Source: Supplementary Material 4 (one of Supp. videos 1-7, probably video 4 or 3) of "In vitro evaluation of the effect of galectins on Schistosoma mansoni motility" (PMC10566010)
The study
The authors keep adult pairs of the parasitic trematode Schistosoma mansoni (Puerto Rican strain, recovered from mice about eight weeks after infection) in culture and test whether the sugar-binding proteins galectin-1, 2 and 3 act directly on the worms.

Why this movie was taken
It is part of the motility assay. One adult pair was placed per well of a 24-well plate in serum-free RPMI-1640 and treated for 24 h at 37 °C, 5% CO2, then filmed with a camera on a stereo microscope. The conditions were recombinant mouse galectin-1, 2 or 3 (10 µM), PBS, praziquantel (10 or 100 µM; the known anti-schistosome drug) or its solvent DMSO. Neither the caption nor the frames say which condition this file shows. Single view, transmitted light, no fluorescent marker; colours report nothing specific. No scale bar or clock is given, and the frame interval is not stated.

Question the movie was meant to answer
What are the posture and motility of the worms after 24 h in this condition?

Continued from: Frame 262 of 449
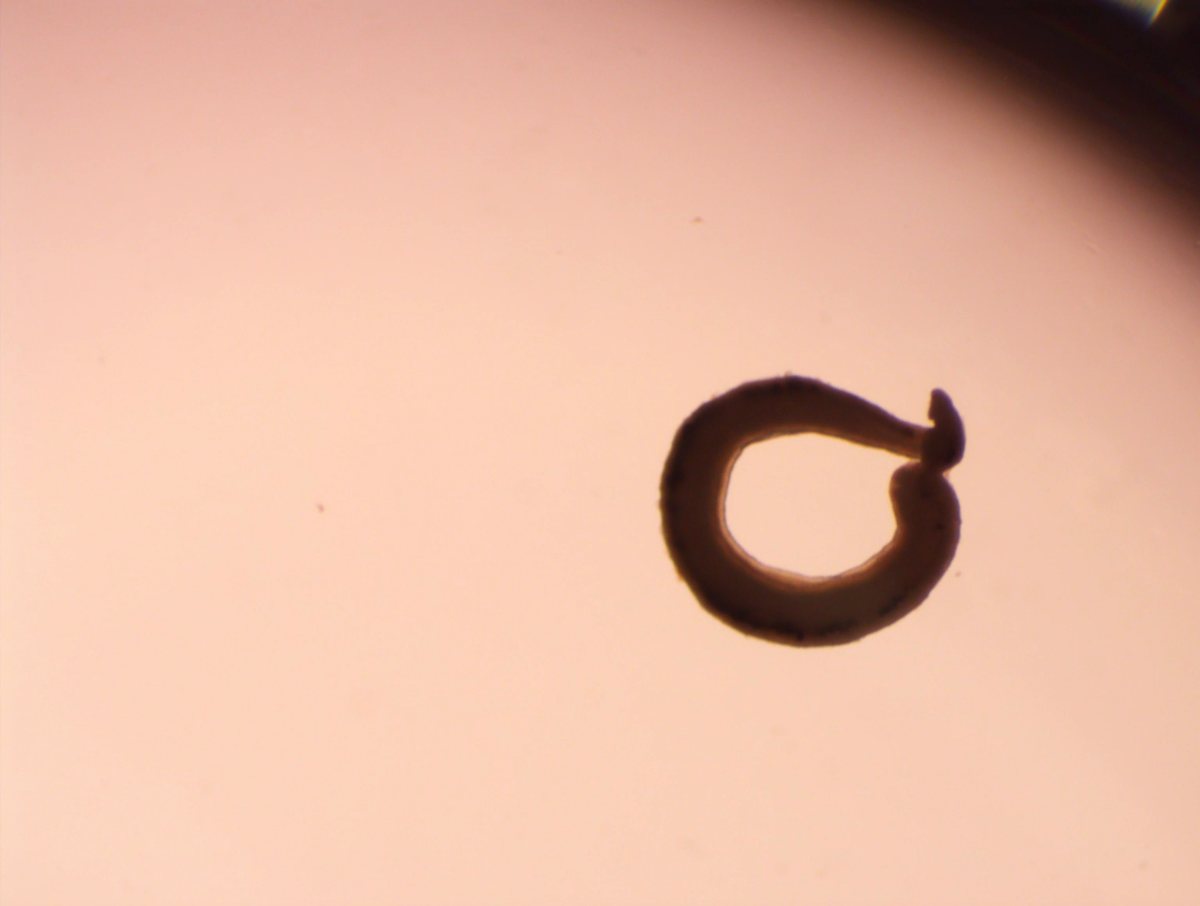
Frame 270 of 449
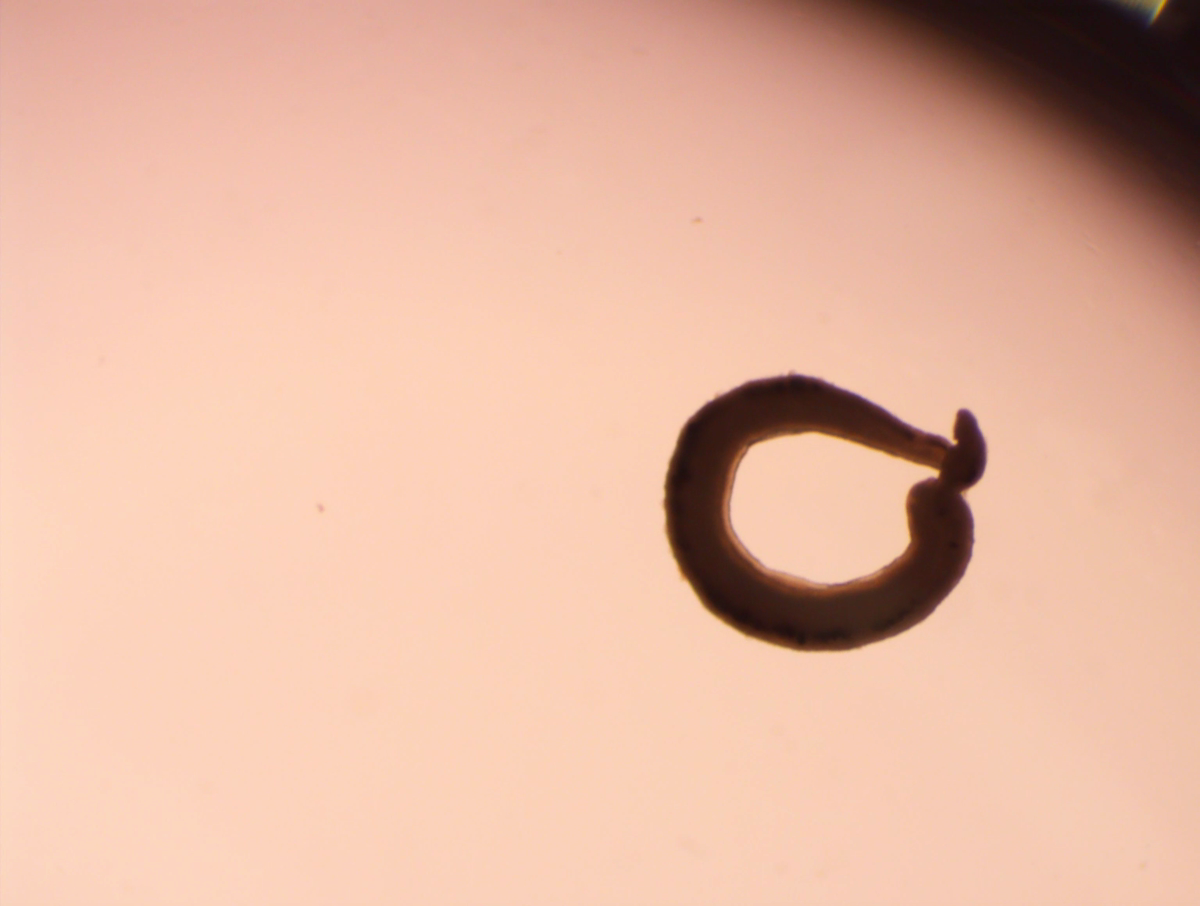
The worm keeps unbending, but its opening stroke runs down in this interval and by the end has slowed to well under half its starting rate. The hook and shoulder move outward together while the lower arc sinks a little, and the enclosed space grows by about a twentieth in both directions with body thickness almost constant. Concave-side longitudinal muscle is probably still losing tone, and the slowing would fit a body wall nearing a less strained curve, or weaker pull from the convex side. The far arc drifts slightly the same way as the hook, so a small part of the displacement is the whole ring shifting.

The hook slides outward along the smooth arm, uncovering more of it on the inner side. No gap has opened, so the smooth tip still lies above or beneath the hook, which supports covering over retraction. The narrow neck and bulging shoulder remain, with no pull to suggest gripping. The worm now shows one slow, reversible bend, which still does not identify the treatment.

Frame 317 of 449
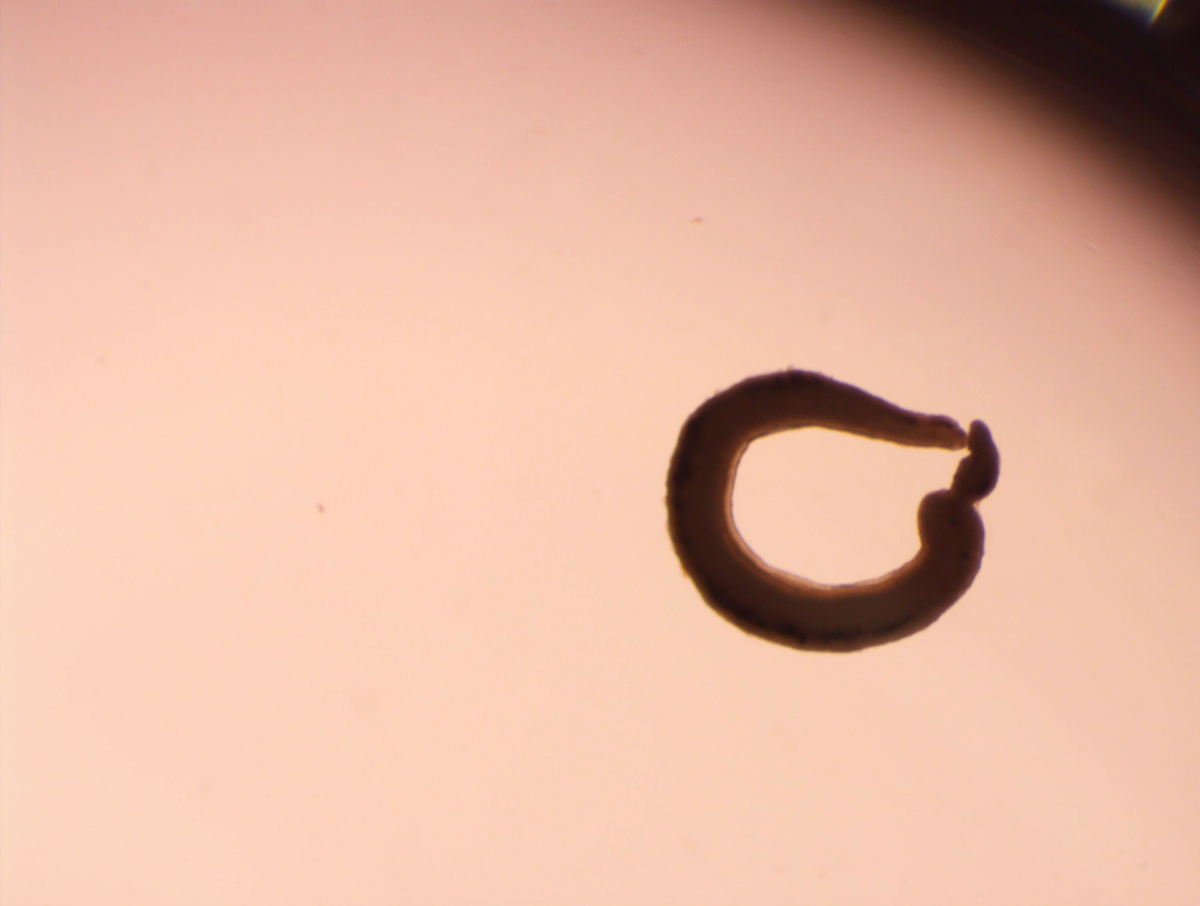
The worm's uncoiling nearly stalls, and the smooth arm takes over as the more active part. At first the hook and shoulder finish a short outward step, and then they hold almost still. The smooth arm then straightens and lifts outward until its tip emerges beside the hook, so the crossing is essentially undone, and the hook takes one more small outward step at the end. The lower arc and body thickness barely change.

Because the smooth arm moves while the hook is paused, its local muscle probably has some independent control, as in its earlier inward dip. Concave-side relaxation, convex-side contraction or elastic recoil could each straighten it. The tip reappears full and blunt, which confirms that it had been covered and not retracted. The ends still lie next to each other, possibly touching, but nothing shows a grip.

The worm keeps its basic C and its narrow neck, so it relaxes only partway: either a resting posture or residual tone. The slow pace still does not reveal the treatment.

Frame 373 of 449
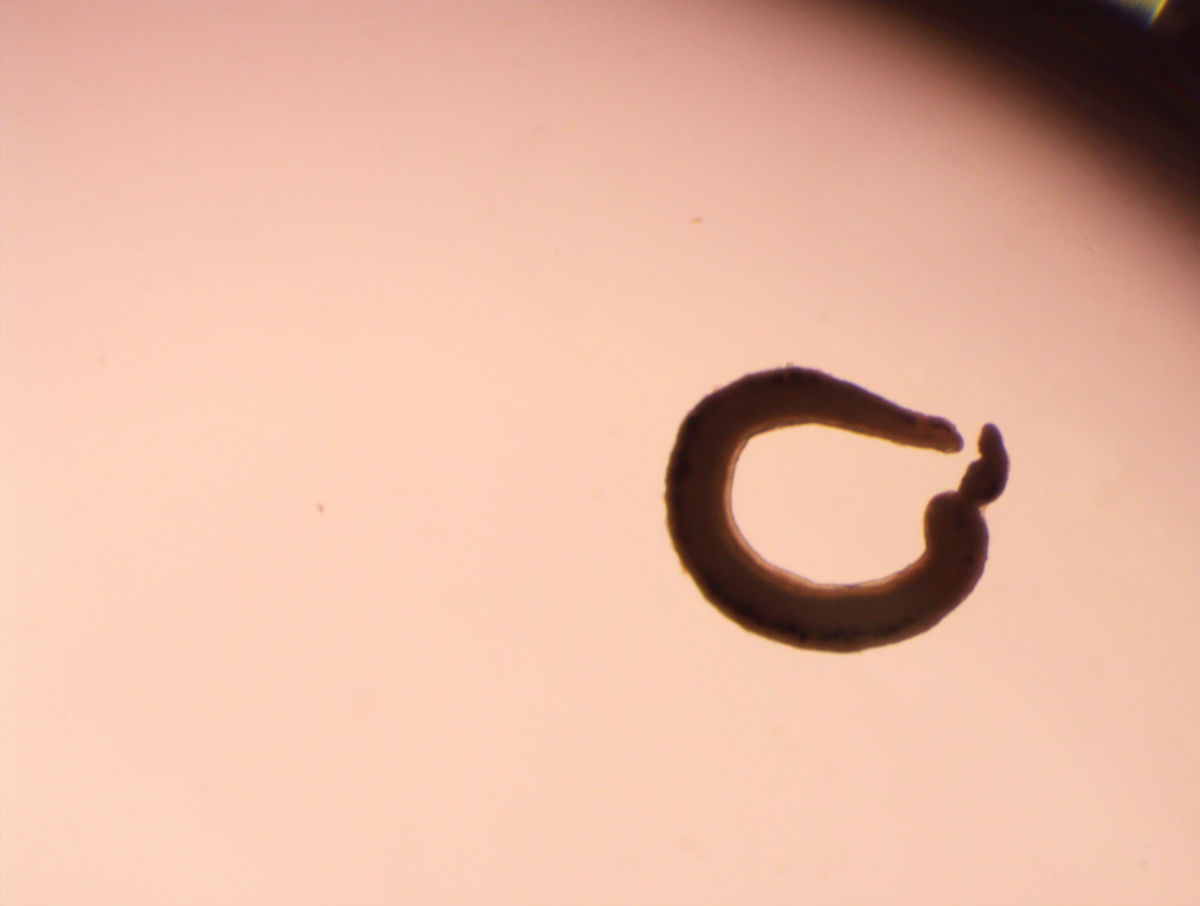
The worm finishes opening its C, then reverses into a new inward bend. At first the hook keeps moving outward with the shoulder, slowing to a near standstill, while the smooth arm stays almost still apart from a slight inward sag. A clear gap opens between the two ends, which part without stretching or snagging, so neither was holding the other at that point. The hook then swings back toward the smooth tip, a little faster by the end, recovering about half of its outward travel. The gap narrows but stays open.

The shoulder moves back by a smaller amount than the hook while the far arc stays anchored, so concave-side longitudinal muscle near the neck is probably regaining tone. Elastic recoil after a convex-side pull could also contribute. The hook also tilts slightly outward and back, perhaps by flexing at the neck, which persists.

A second change of direction supports waxing and waning muscle activity over a fixed contracture. It remains low in amplitude, and the treatment is still unknown.

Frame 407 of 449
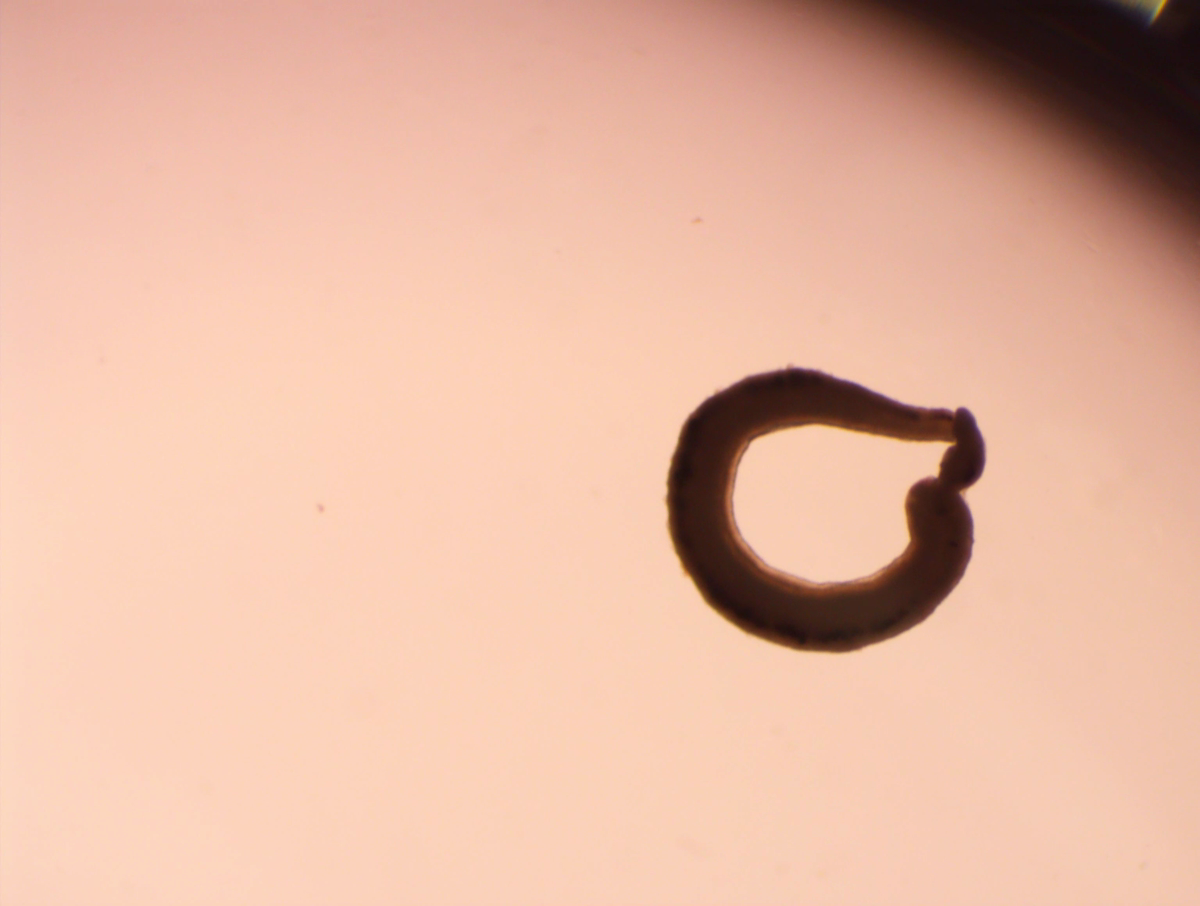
The worm closes its C a second time, and the hooked end again meets and covers the smooth tip. The hook moves inward fastest while the gap is still open, then slows to small steps as the ends meet, although it does not reverse. The first closure also slowed around contact. Resistance between the ends therefore becomes a likelier cause than a chance dip in neural drive, though easing muscle effort could do the same.

The shoulder and adjoining flank shift inward with the hook while the far arc stays anchored, so concave-side longitudinal muscle is probably shortening behind the neck again. This continued stroke makes the passive recoil considered in the last note less likely. The smooth arm lifts slightly outward, perhaps by its own straightening or because the hook nudges it; no tugging shows a sucker grip.

Closing, opening and closing again supports repeated, slow bending by the same body region over a fixed contracture, but the treatment is still unknown.

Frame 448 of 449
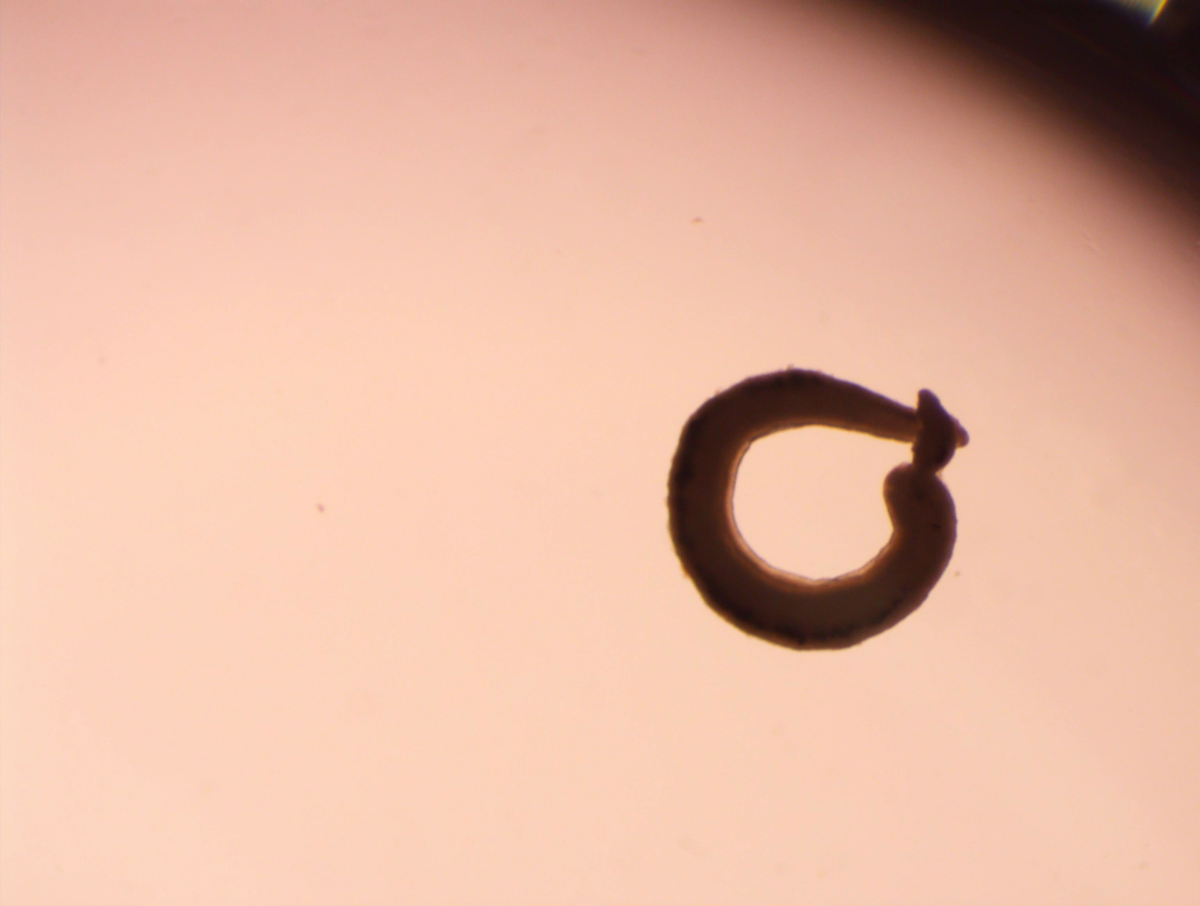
The worm completes its second coil by sliding the hooked end across the smooth arm, repeating the crossing of the first closure. The hook creeps while it presses against the smooth end, makes a brief faster step, and then advances more slowly, and the smooth tip emerges on its outer side, so it was again covered and not retracted. The first closure also had a creep at contact followed by a surge. Two such stick-and-slip passages favour modest mechanical resistance between the ends over a chance fluctuation in neural drive, and there is still no visible gripping.

The shoulder and adjoining flank move inward and the lower arc lifts slightly, narrowing the enclosed space by about an eighth, while the far arc and most of the smooth arm stay anchored. Longitudinal muscle on the concave side is probably shortening in the same stretch as before, carrying the hook with its shape unchanged.

Over the movie, the worm keeps a curled posture and bends slowly and reversibly without changing place. It is alive and not rigidly contracted, but partial contracture or reduced motility remains possible without a timescale or an identified control, and the treatment cannot be inferred.

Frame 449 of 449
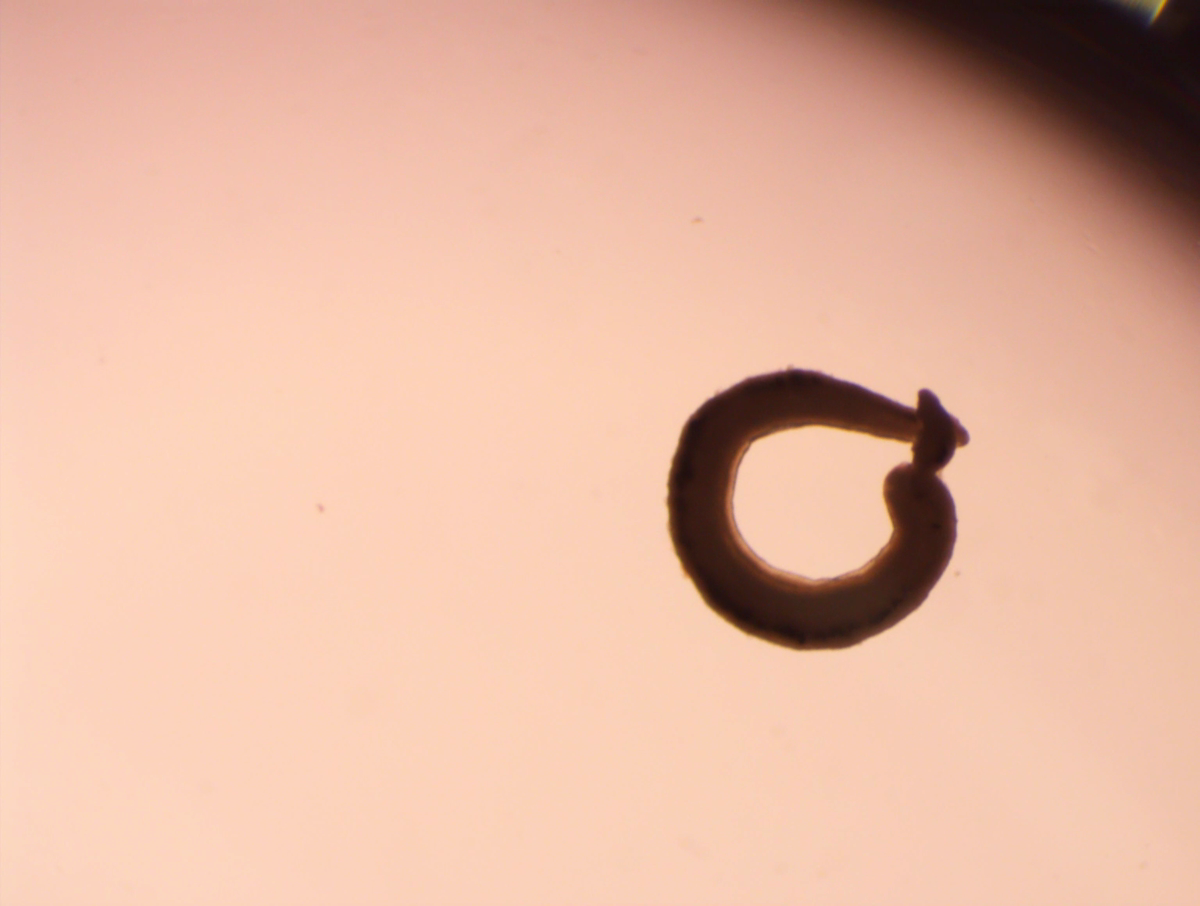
The worm does not visibly move in this last single-frame step: it still holds its second coil, with the hooked end lying across the smooth arm and the smooth tip showing beyond it. At the slow pace seen so far, one frame is too short to show whether its muscle is still shortening, holding tone or about to release, so this stillness should not be read as paralysis.

The movie therefore ends partway through a coil, and whether the worm would open again, as it did after the first closure, is not recorded. The posture and motility reading stands: a curled worm with slow, reversible bending and no visible change of place, in an unidentified condition.

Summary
Body-wall muscle under the tegument bends an adult schistosome, and the nervous system normally coordinates it. This movie shows one thick worm, probably the male; no separate female is visible. The worm starts as an open C (frame 1). The smooth end, probably the tail, bends inward first, and the lobed end, very probably the head, follows from about frame 24, with a brief slowing near frame 42. The lobed end meets the smooth end, creeps while they touch, then slips past by frame 73, and the worm coils past a full turn by frame 159. The coil is tightest at about frames 193-208 and begins to release by about frame 212. Uncoiling speeds up to about frame 262, then runs down; the ends part near frame 324 and the gap is widest near frame 350. The worm then bends inward again, touches by about frame 383, and ends in a second, looser coil (frames 448-449). Longitudinal muscle on the concave side probably drives closure; relaxation, elastic recoil or opposing muscle could drive opening. Body length changes by only about 3% and the far arc keeps its thickness, while the lower arc thickens by about 8% at the tightest coil, so bending dominates over whole-body shortening.

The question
The movie answers this partly. The worm is alive, holds a C to closed-coil posture, and bends slowly and smoothly in place. Closure (to about frame 200), opening (about frames 212-350) and renewed closure (to frame 448) argue against full paralysis or a fixed, irreversible contracture. Among five other movies of the study, four show worms whose outlines change by a similar amount per frame, and one shows a coiled worm that does not move at all; this worm clearly belongs with the moving ones. Their conditions are not stated in the files either, and one worm per movie cannot rank treatments. In other work, praziquantel-exposed males were motionless half-moons during the first hour, while untreated worms showed peristaltic waves and constant sucker movement [PMC7846515]. This worm shows neither complete stillness nor a travelling wave, so mildly reduced motility or partial contracture with waxing tone remains possible. Without a frame interval or an identified control I cannot give a speed, the treatment cannot be inferred, and the female's motility cannot be assessed.

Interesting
First, the worm bends mainly behind the lobed end while the far arc shifts by only about a quarter of a body width. This could mean regional muscle drive, or anchorage or friction against the well. The pattern is clear, the cause is not; side-view filming and midline curvature tracking in control and treated worms would test it.

Second, both closures creep when the ends touch and then surge as they slip past, strongly the first time (frames 60-73) and weakly the second (about frames 400-424). This favours mechanical resistance between the ends over fluctuating neural drive, with moderate confidence. The narrow neck and shoulder beside them persist throughout and recur in the other worms, so I read them as male forebody anatomy ahead of the canal folds with fairly high confidence; locating the suckers at higher magnification would confirm it.

Third, the smooth end moves on its own: it swings inward at the start while the lobed end is still (about frames 10-24), flexes when the coil has nearly stopped (to about frame 205), and straightens while the hook pauses (by frame 317). In the first case the ends are far apart, so contact cannot transmit the force. This suggests partly independent local motor control, with moderate confidence; tracking both ends with and without neurotransmitter blockers would test it.

